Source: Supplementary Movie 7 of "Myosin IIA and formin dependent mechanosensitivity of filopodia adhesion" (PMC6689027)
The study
The authors overexpress myosin X, a motor protein linked to filopodia (thin, finger-like, actin-based cell extensions), in cultured cells on fibronectin-coated glass. They test how myosin II motors and formins bear on the behaviour and adhesion of filopodia.

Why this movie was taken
It shows a living Cos-7 cell (monkey, fibroblast-like) expressing myosin X that lacks its FERM domain, the part that binds integrin adhesion receptors. Cos-7 cells naturally lack myosin IIA, and none is understood to be added here; a companion movie has it added. Red, the only colour visible, is taken to be the fluorescently tagged truncated myosin X; the exact tag for this movie is not stated in the text available. Single panel. The printed clock, read as minutes:seconds, runs from 00:00 to 04:05; 50 frames, so about 5 s apart. Scale bar 2 µm. The microscope used for this movie is not stated.

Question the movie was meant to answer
Does a cell with this truncated myosin X have filopodia, and if so, how do they behave over a few minutes?

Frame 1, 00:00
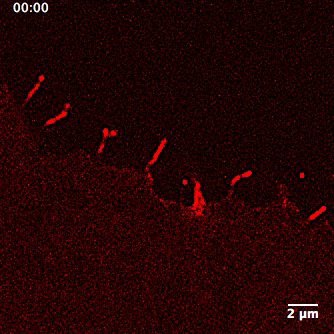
The edge of this Cos-7 cell carries filopodia, each normally a parallel actin bundle in a sleeve of membrane. Filaments elongate at the tip, where formins can add subunits, while the bundle tends to flow back toward the cell; the balance sets whether a filopodium grows or shrinks. Myosin X walks outward along the actin toward the tip, and its FERM domain can bind integrins there, helping the tip grip fibronectin. Myosin II filaments near the base can pull on the bundle and, in other work, strengthen such adhesions. This cell lacks myosin IIA, and its expressed myosin X lacks the integrin-binding domain, although endogenous myosin X and other myosin II isoforms may remain. The movie therefore asks whether filopodia still exist and whether they hold or wander.

They do exist: truncated myosin X marks about six projections, roughly 1.5–2.5 µm long, beyond the dim cell body. It fills much of their shafts, with distinct tip spots on only some, so the motor still enters filopodia without FERM. One has two spots at its end, perhaps a fork or two neighbours. A broad, tapering cluster at the margin may be several bundles converging, and the isolated spots could be tips of filopodia with unseen shafts. A single frame cannot show adhesion or movement.

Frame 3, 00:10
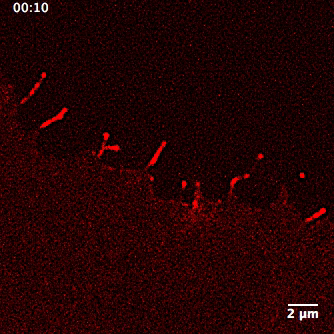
The filopodia persist but behave very differently from one another, as if each sets its own balance between tip growth and rearward flow. In the bent filopodium past the broad cluster, a patch of truncated myosin X moves steadily outward about 1.4 µm in 10 s (about 0.14 µm/s), leaving the bright shaft behind and veering from its line. In other cells at room temperature, myosin X filopodia extended at about 0.05 µm/s while the motor itself walked along them at about 0.25 µm/s (PMC5651867). This speed lies between, so rapid actin elongation at the tip, perhaps formin-driven, and a motor cluster walking along an unseen bundle are both possible.

The fork goes the other way: its side arm slides about 1 µm cellward while the main tip drops only slightly. Retrograde flow could carry the junction, or a neighbouring filopodium could be swinging across. Several shaft signals also edge cellward, supporting rearward flow. The broad cluster loses signal and thins, probably as bundles retract or leave focus. One isolated spot stays put, but 10 s cannot establish adhesion.

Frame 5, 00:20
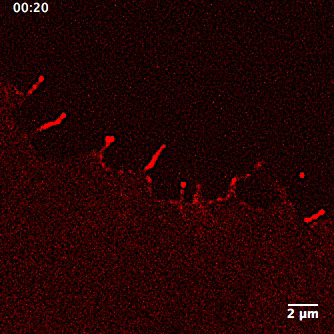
The filopodia mostly hold their length while swinging and slipping slowly back, as expected of flexible actin bundles only weakly gripped along their sides. The fork closes within about 5 s: its side arm pivots outward and joins the main tip in one broad myosin X head. That corrects my suggestion that retrograde flow carried the junction, and favours a mobile arm or neighbour, perhaps drawn in by membrane tension or by motors bridging bundles.

The bent filopodium's advance was brief. Its tip has dropped back about 0.5 µm and dimmed, so growth probably stalled as motors dispersed or the tip left focus. Several shaft-filled filopodia settle cellward by 0.15–0.4 µm at their tips, compatible with rearward flow slightly outpacing assembly.

One isolated spot now shows a faint stalk to the margin, confirming it as a filopodial tip. It and the more distant spot barely move, so some tips are stationary, though adhesion remains unproven.

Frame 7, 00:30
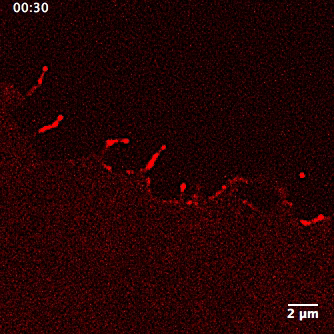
Individual filopodia switch between stalling and sudden extension, suggesting that assembly at each tip is intermittent. The farthest-left filopodium lengthens about 0.7 µm, mostly in the last 5 s (roughly 0.1 µm/s); its shaft signal thins as one myosin X spot leads and another remains near the former tip. New actin growth carrying some motors forward fits this, though motors spreading along an existing bundle could look similar.

The fork's broad head draws out a spot-tipped arm, nearly parallel to the margin and reaching about 1 µm. The earlier joining was therefore not lasting; either a branch is growing or overlapping bundles are sliding apart.

The bent filopodium keeps failing: its far end fades and falls back over 1 µm while its shaft leans over, as expected if an unanchored bundle shrinks or buckles under rearward flow. The far-right filopodium slips cellward and bends, while the distant isolated spot stays fixed, perhaps held locally by endogenous adhesion proteins.

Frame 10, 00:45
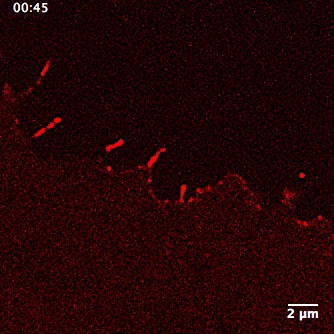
The filopodia now differ most in how motors distribute along shafts, with tip movement uncoupled from it. The far-left tip advances another 0.5 µm or so, nearly all in the first 10 s, then stalls; truncated myosin X gathers into a distal streak while the proximal shaft empties, fitting another burst of assembly with motors near the growing end.

In the short central filopodium the tip stays put, yet its spot lengthens into a rod reaching the margin. Retrograde flow may be carrying motors back while assembly balances it, though new motors could be entering from the base. Its second-left neighbour slips cellward as its signal breaks into beads.

The fork's arm swings outward and merges with the head into one rod, favouring mobile bundles over stable branching. The bent filopodium's signal now outlines a rounded bulge of the margin, so it was probably absorbed into the edge rather than simply shrinking, as I suggested. The far-right filopodium dims in place, while the distant spot remains fixed.

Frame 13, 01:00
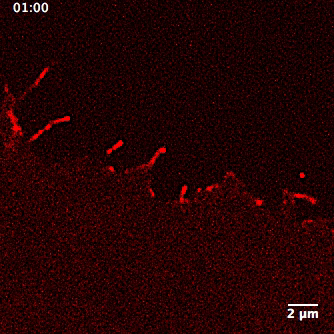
Tip growth and rearward flow now show up together in one filopodium. The second from the left pushes its tip out about 0.6 µm in the first 5 s (about 0.1 µm/s), creeps a little further, then stalls. Meanwhile its shaft signal edges cellward by about 0.3 µm and a kink forms midway. A burst of actin assembly, perhaps formin-driven, with a weakly held bundle slipping back behind it would explain this. In the far-left filopodium, the bright truncated myosin X slides about 0.5 µm cellward and spreads into the shaft that had emptied, yet a faint distal shaft still reaches roughly the former tip. Motors therefore probably ride actin rearward while the tip largely holds.

Toward the far right, a filopodium about 1.8 µm long becomes visible within 5 s, lying almost along the margin, and then holds. That is faster than the tip growth seen here, so an existing bundle probably swung into focus or filled with motors. Myosin X also gathers abruptly at the far-left cell edge, perhaps in a ruffle or nascent bundles. The distant spot remains fixed.

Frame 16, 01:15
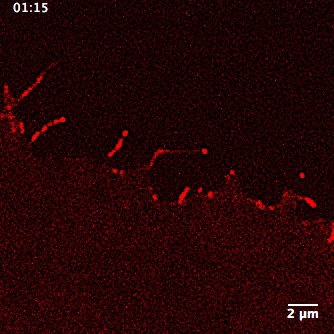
The straight filopodium next to the former fork (the fork's neighbour from here on) now extends farther than any filopodium so far, although the expressed myosin X lacks its FERM domain. Its tip spot advances about 2.8 µm in 15 s, accelerating after the first 5 s to roughly 0.2 µm/s, while a thin shaft appears behind it and a bend marks the former tip. Formin-driven elongation could carry a motor cluster outward, but myosin X walks along filopodia at a similar speed in other cells (about 0.25 µm/s; PMC5651867), so motors running along a faint, pre-existing bundle fit equally well. The new segment runs nearly parallel to the margin, over a bent base that looks poorly braced.

The far-left filopodium keeps its faint distal shaft while its bright signal slides about 0.8 µm farther cellward. The second from the left shortens by about 0.3 µm and beads, whereas the former fork, now a single rod, lengthens about 0.7 µm, mostly in the last 5 s.

Right of the bulge, a marginal spot becomes a rod, lies along the edge, then splits, fitting a loose filopodium sweeping sideways. The distant spot remains fixed.

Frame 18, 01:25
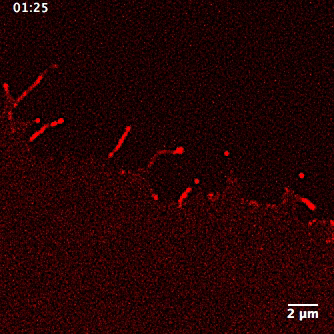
Fast outgrowth without the FERM domain is proving short-lived, even as other sites become active. The fork's neighbour loses about 1.6 µm of its 2.8 µm extension within 5 s (about 0.3 µm/s), then stalls with a thicker myosin X head. This outpaces the shaft drift seen here, so rearward flow alone is unlikely; an unanchored tip was probably pulled back by membrane tension as its thin bundle collapsed. Motors sliding back along a shaft too faint to see could look similar. The former fork does better: it gains about another 0.4 µm by 01:20 and keeps it.

Meanwhile, tip spots leave the margin in three places. The bulge's spot advances about 1.4 µm over 10 s and the one beside the short rod about 0.6 µm; another near the far left moves about 1.2 µm, trailing a faint stalk. All accelerate after the first 5 s to 0.1–0.2 µm/s, fitting either tip assembly carrying motors or motors walking out along faint bundles.

The far-left filopodium's faint tip holds, and the distant spot stays fixed.

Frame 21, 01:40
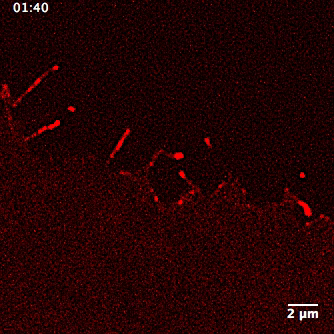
Filopodial tip spots keep outrunning the motor-rich shafts, but their bursts end within seconds and they then drift sideways. The spot near the far left travels about 2.2 µm in 10 s, at up to 0.25 µm/s, then slips about 0.5 µm sideways. The bulge's spot gains about 1.6 µm in the same time, stalls and stretches backward. The fastest step equals the walking speed of myosin X measured in other filopodia (PMC5651867), so motors may be running along faint bundles as well as riding on growing tips; the sideways slip suggests a poorly anchored bundle either way.

The far-left filopodium offers a contrast: its long-faint tip holds position while truncated myosin X reappears there by 01:35. Motors probably walked out along the persisting bundle, so a bright tip need not mean growth.

Beside the bulge, a thin signal now joins the tip spot to the fading rod through a sharp kink. What I treated as separate neighbours is therefore probably one buckled filopodium. The fork's neighbour also bends more sharply as its shaft dims, and the filopodium that appeared toward the far right at 00:55 curls cellward by about 0.5 µm. The distant spot stays fixed.

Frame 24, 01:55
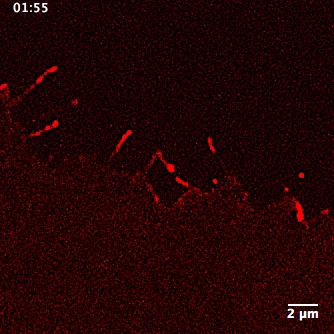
Sideways swinging now dominates over growth, as expected of filopodia that bend at weak points and have poorly anchored tips. The outer segment of the fork's neighbour keeps its length of about 1.3 µm while turning about 40° around its kink; its myosin X head moves about 1 µm cellward, mostly in the last 5 s. Membrane tension or cortical flow dragging a hinged bundle would explain this better than disassembly; twisting of the actin core, which makes filopodia buckle in other cells (PMC8960877), could contribute.

The buckled filopodium's tip drifts back about 0.5 µm as its spot stretches into a rod. The bulge's tip largely holds while its signal also lengthens basally, and a faint shaft appears by 01:50, confirming a filopodium rooted there. Both suggest motors riding actin rearward.

The spot near the far left almost vanishes at 01:45, then partly recovers about 0.5 µm from where it was, so motor dispersal or defocus is likelier than tip loss. The far-left tip and the former fork's tip hold as their basal signal fades; the distant spot also stays fixed.

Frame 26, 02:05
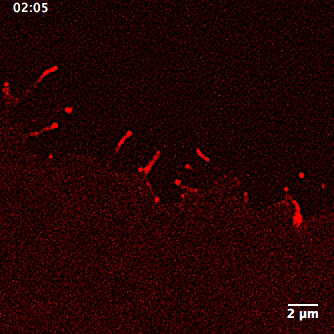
Poorly braced filopodia now fold over, while tip spots still shoot out nearby. The outer segment of the fork's neighbour disappears within 5 s, and truncated myosin X instead lights up its base segment, brightest about 1.3 µm below the kink. That distance matches the lost segment's length, and the base gains roughly as much signal as the outer segment loses. The segment therefore probably hinged shut onto its own base, continuing the earlier swing; collapse with motors carried rearward is also possible. The bulge's filopodium likewise tilts nearly 30°, its tip sweeping about 1.1 µm sideways and cellward, probably dragged by membrane tension or cortical flow.

Two probable tip spots meanwhile travel about 1.7–2.1 µm, one below the bulge's filopodium, the other near the far-right margin. Their speeds of 0.1–0.2 µm/s fit tip growth or motors walking along faint bundles; neither shows a shaft.

The spot near the far left brightens while slipping about 0.6 µm cellward and sideways, supporting dispersal or defocus over tip loss. The far-left tip and distant spot hold.

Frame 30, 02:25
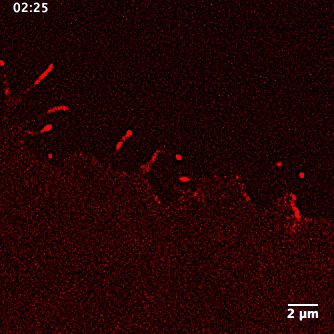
Filopodia keep renewing themselves at different tempos. Beside the curled filopodium toward the far right, a tip spot advances about 1.7 µm over 20 s (about 0.1 µm/s), suggesting slower but more sustained actin assembly carrying truncated myosin X. At the far-left edge, another tip advances about 1 µm in the last 5 s, trailing a faint stalk.

At the base of the fork's neighbour, a spot lingers, then jumps about 1.6 µm outward between 02:15 and 02:20 on a faint stalk, and is gone by 02:25. Another spot then lies about 1.2 µm beyond the old kink, probably the folded segment reopening.

The bulge's filopodium keeps falling cellward and is lost from view at 02:20. At 02:25 a short rod of myosin X lies at the margin about 1 µm farther along the same path, so that filopodium has probably come down there.

The spot near the far left keeps its tip while its signal extends about 1.3 µm cellward, fitting motors riding rearward actin flow. Both probable tip spots I described last time vanished by 02:10, so they may never have been lasting filopodia. The former fork's tip and the distant spot hold.

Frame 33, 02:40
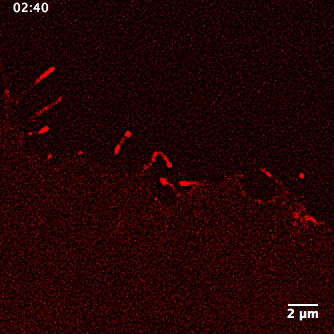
Tips keep swinging while their bases stay attached, as loosely anchored, flexible bundles would. The lone tip spot beyond the kink of the fork's neighbour becomes linked to that kink by 02:30, then the outer segment bends about 30° cellward while keeping roughly its length of 1.1–1.3 µm. This supports the reopening I proposed.

Toward the far right, the advancing tip gains about another 0.7 µm by 02:30 and stops. By 02:40 it has swept about 1.3 µm sideways and cellward, and truncated myosin X outlines its shaft back to the margin. That confirms a rooted filopodium, probably dragged by membrane tension or cortical flow. The curled filopodium beside it collapses to its base, and a rod then points the other way along the margin.

In the former fork the tip holds as the basal cluster slips about 0.2 µm, consistent with slow rearward flow balanced by assembly. The rod near the far left straightens and swings cellward at its tip, its motors thinning along the shaft. Below the fork's neighbour, another short filopodium appears by 02:35, beside the rod left by the bulge's fallen filopodium. The distant spot stays fixed.

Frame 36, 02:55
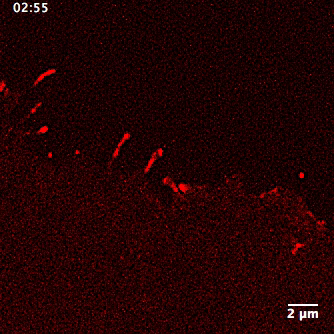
Filopodia keep collapsing at their bases or kinks while several tips hold, so failure seems to start with bending more than actin loss. The filopodium that grew toward the far right leans cellward by 02:45. By 02:50 its free end has apparently swept about 2 µm onto the margin, leaving a truncated myosin X streak where the dark bay had been. Membrane tension or cortical flow could drag it down, though the advancing cell edge may also have engulfed it.

The fork's neighbour loses its outer segment within 5 s as its base segment thickens and brightens up to the old kink. This second closure strengthens the hinge idea, although rapid collapse remains possible. Below it, the short new filopodium and the rod left by the bulge's filopodium draw together at the margin by 02:55, as if being dragged into one place.

In a filopodium near the far left, distal signal fades and a proximal patch drifts about 0.4 µm cellward over 10 s, fitting motors riding retrograde flow. The outermost rod there bows with its length kept. A short rod appears inside the far-right margin at 02:55, perhaps a folded filopodium. The distant spot stays fixed.

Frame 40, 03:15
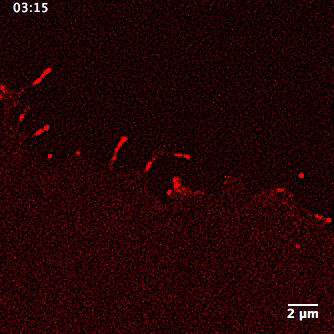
The fork's neighbour rebuilds its outer segment, so folding or collapse does not end a filopodium whose base survives. Its tip spot creeps about 0.4 µm past the old kink by 03:00, shoots about 1.4 µm farther by 03:05 (nearly 0.3 µm/s), then slows and stalls. The new segment reaches about 2 µm, longer than the one lost, and a faint shaft links it to the base. Unfolding alone therefore looks insufficient: either rapid actin assembly contributes, or motors run along a faint bundle, which the speed fits at least as well. As the advance ends, the spot draws out basally into a rod, fitting motors riding rearward actin flow. The former fork's tip slips about 0.3 µm cellward as its signal fills the shaft toward the base.

Below the fork's neighbour, the two short filopodia merge into one knot that then stands more upright, and a spot separates at its base. Near the far left, one filopodium slips about 1 µm cellward while the bowed one straightens, showing bending is reversible. The short rod inside the far-right margin shrinks to a faint spot, probably disassembling or leaving focus. The distant spot stays fixed.

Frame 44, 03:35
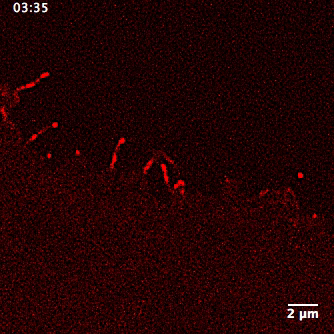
A new filopodium reaches out beside the fork's neighbour, going through the familiar burst, stall and sway. The spot I described as separating at the base of the knot was its tip. It advances about 0.6 µm by 03:20, then about 1.4 µm by 03:25 (nearly 0.3 µm/s), trailing a faint stalk and touching the neighbour's base. Instead of sticking, it swings about 0.8 µm away over 10 s as truncated myosin X fills the shaft. Rapid actin assembly, or motors walking out along a faint bundle, could give the burst; motors riding rearward flow could then fill the shaft.

The neighbour's outer segment again bends about 30° cellward by 03:30, then loses about 0.7 µm in 5 s while dimming, so its rebuilt length was not stabilised.

Near the far left, one tip gains about 0.5 µm, mostly after 03:25, while its basal patch slips slightly cellward, so assembly may outpace flow. Another filopodium there apparently collapses onto the margin, and the outermost tip slips about 0.4 µm as its signal spreads toward the base. The distant spot stays fixed.

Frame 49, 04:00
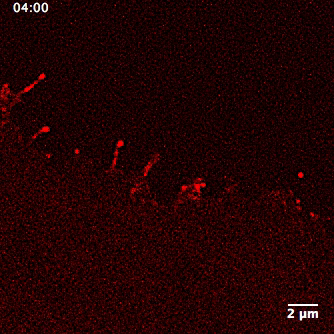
The filopodium that rose beside the fork's neighbour now topples, so its growth never led to a firm hold. Its tip sweeps about 1.5 µm by 03:50, from leaning toward that neighbour, through upright, to leaning away, then about 1 µm more in the next 5 s. By 04:00 its truncated myosin X lies in a knot at the margin, tangled with adjacent signal. Cortical flow or membrane tension probably dragged a bundle hinged at its base, though fusion with other bundles may add to the knot.

The neighbour's outer segment fades over about 20 s, yet its base segment keeps its length and does not brighten. Motor loss, disassembly or defocus therefore fits this loss better than the folding seen earlier, when the base brightened as the outer segment vanished.

Near the far left, one tip drops about 0.5 µm by 03:40, then holds with motors concentrated in its head. The former fork's tip slips only about 0.2 µm as its shaft dims, so motors probably shift toward tips without growth. Toward the far right, one marginal spot moves out briefly, then vanishes. The distant spot stays fixed.

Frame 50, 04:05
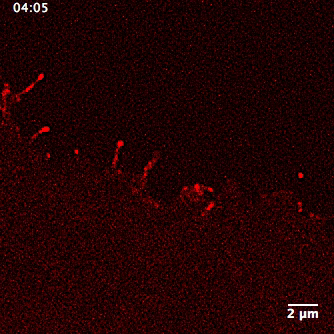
The knot where the filopodium toppled loosens within 5 s, so the bundles there had probably only crossed or folded together. Truncated myosin X now separates into three spots along a rounded stretch of margin, the outermost about 0.5 µm farther along. A new rod about 1 µm long lies just beyond and cellward. It could be the toppled filopodium dragged further by cortical flow, or another bundle filling with motors or coming into focus; one 5 s step cannot decide. The fusion I suggested last time now looks less likely.

The surviving segment of the fork's neighbour extends its signal about 0.7 µm toward the margin while its outer end barely moves, fitting motors riding rearward flow or entering from the base. The former fork's tip holds over this step, though it has slid about 1 µm cellward since 01:55; the distant spot stays fixed to the end.

Over four minutes, then, this cell makes filopodia without the FERM domain on its expressed myosin X. Many extend, sway and fold, but a few tips stay put, perhaps through endogenous adhesion proteins; without an adhesion marker, attachment remains inferred.

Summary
A filopodium's length depends on actin assembly at its tip and rearward flow of its bundle; whether it holds position depends on its grip on the substrate. Myosin X walks toward the tip, and here the expressed form lacks the domain that binds integrins. The Cos-7 edge carries filopodia throughout, filled to varying degrees with truncated myosin X. Some tip spots advance in bursts of about 0.1–0.3 µm/s: the fork's neighbour gains about 2.8 µm by 01:15 but soon loses more than half. It then swings (01:55), folds or collapses (02:00, 02:45), regrows (03:05) and finally fades to its base. Others sway, or topple onto the margin (02:50, 03:55–04:00), while motors redistribute along shafts even when tips hold. The former fork becomes a single rod that lasts to the end: it lengthens by 01:20, holds for over a minute, and slides about 1 µm cellward by 04:05. Formin activity, cortical flow and membrane tension remain inferences.

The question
Yes: this cell has filopodia with truncated myosin X, from 00:00 to 04:05, and several carry tip spots. The movie answers that part clearly. It answers behaviour partly. Many filopodia are mobile and short-lived in their extensions, swinging, kinking and collapsing (01:15–02:05, 02:45–02:55, 03:35–04:00), yet the far-left one and the former fork probably persist throughout. Frames at 00:00, 00:45, 01:55, 02:55 and 04:05 show both renewal and persistence. This matches other work, in which myosin X without its MyTH4/FERM region still made filopodia, but more dynamic ones that seemed unable to attach (PMC8456781). The movie cannot show adhesion directly, because only myosin X is visible, nor can one cell without its companion separate the effect of the missing FERM domain from that of absent myosin IIA. Endogenous full-length myosin X may also contribute.

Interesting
First, in the fork's neighbour the kink, or the surviving end, lies within about 0.3 µm of one place at 01:55, 02:55 and 04:05, while the segment beyond it comes and goes. At 02:00 the base gains about as much signal as the outer segment loses, as folding would give. An adhesion partway along the shaft could act as a hinge; a stiffer base bundle could too. Confidence is moderate for position, low for adhesion. Image vinculin or active integrin with interference reflection.

Second, truncated myosin X shifts along shafts while tips hold, as at 01:35 in the far-left filopodium. Motor signal may therefore misreport length. The fastest bursts match the walking speed of myosin X in other filopodia (about 0.25 µm/s, against about 0.05 µm/s for extension; PMC5651867), so some could be motors walking. Confidence is moderate. Add membrane and actin labels, photobleach shafts, and perturb formins genetically.

Third, the distant spot moves only about 0.1 µm in four minutes, without a visible shaft. Two small spots near the far left, first clear at about 02:05 and 02:30, also drift less than 0.3 µm afterwards. They may be anchored tips, membrane remnants left on fibronectin, or debris. Confidence in their identity is low. A membrane label and photobleaching recovery would help decide.

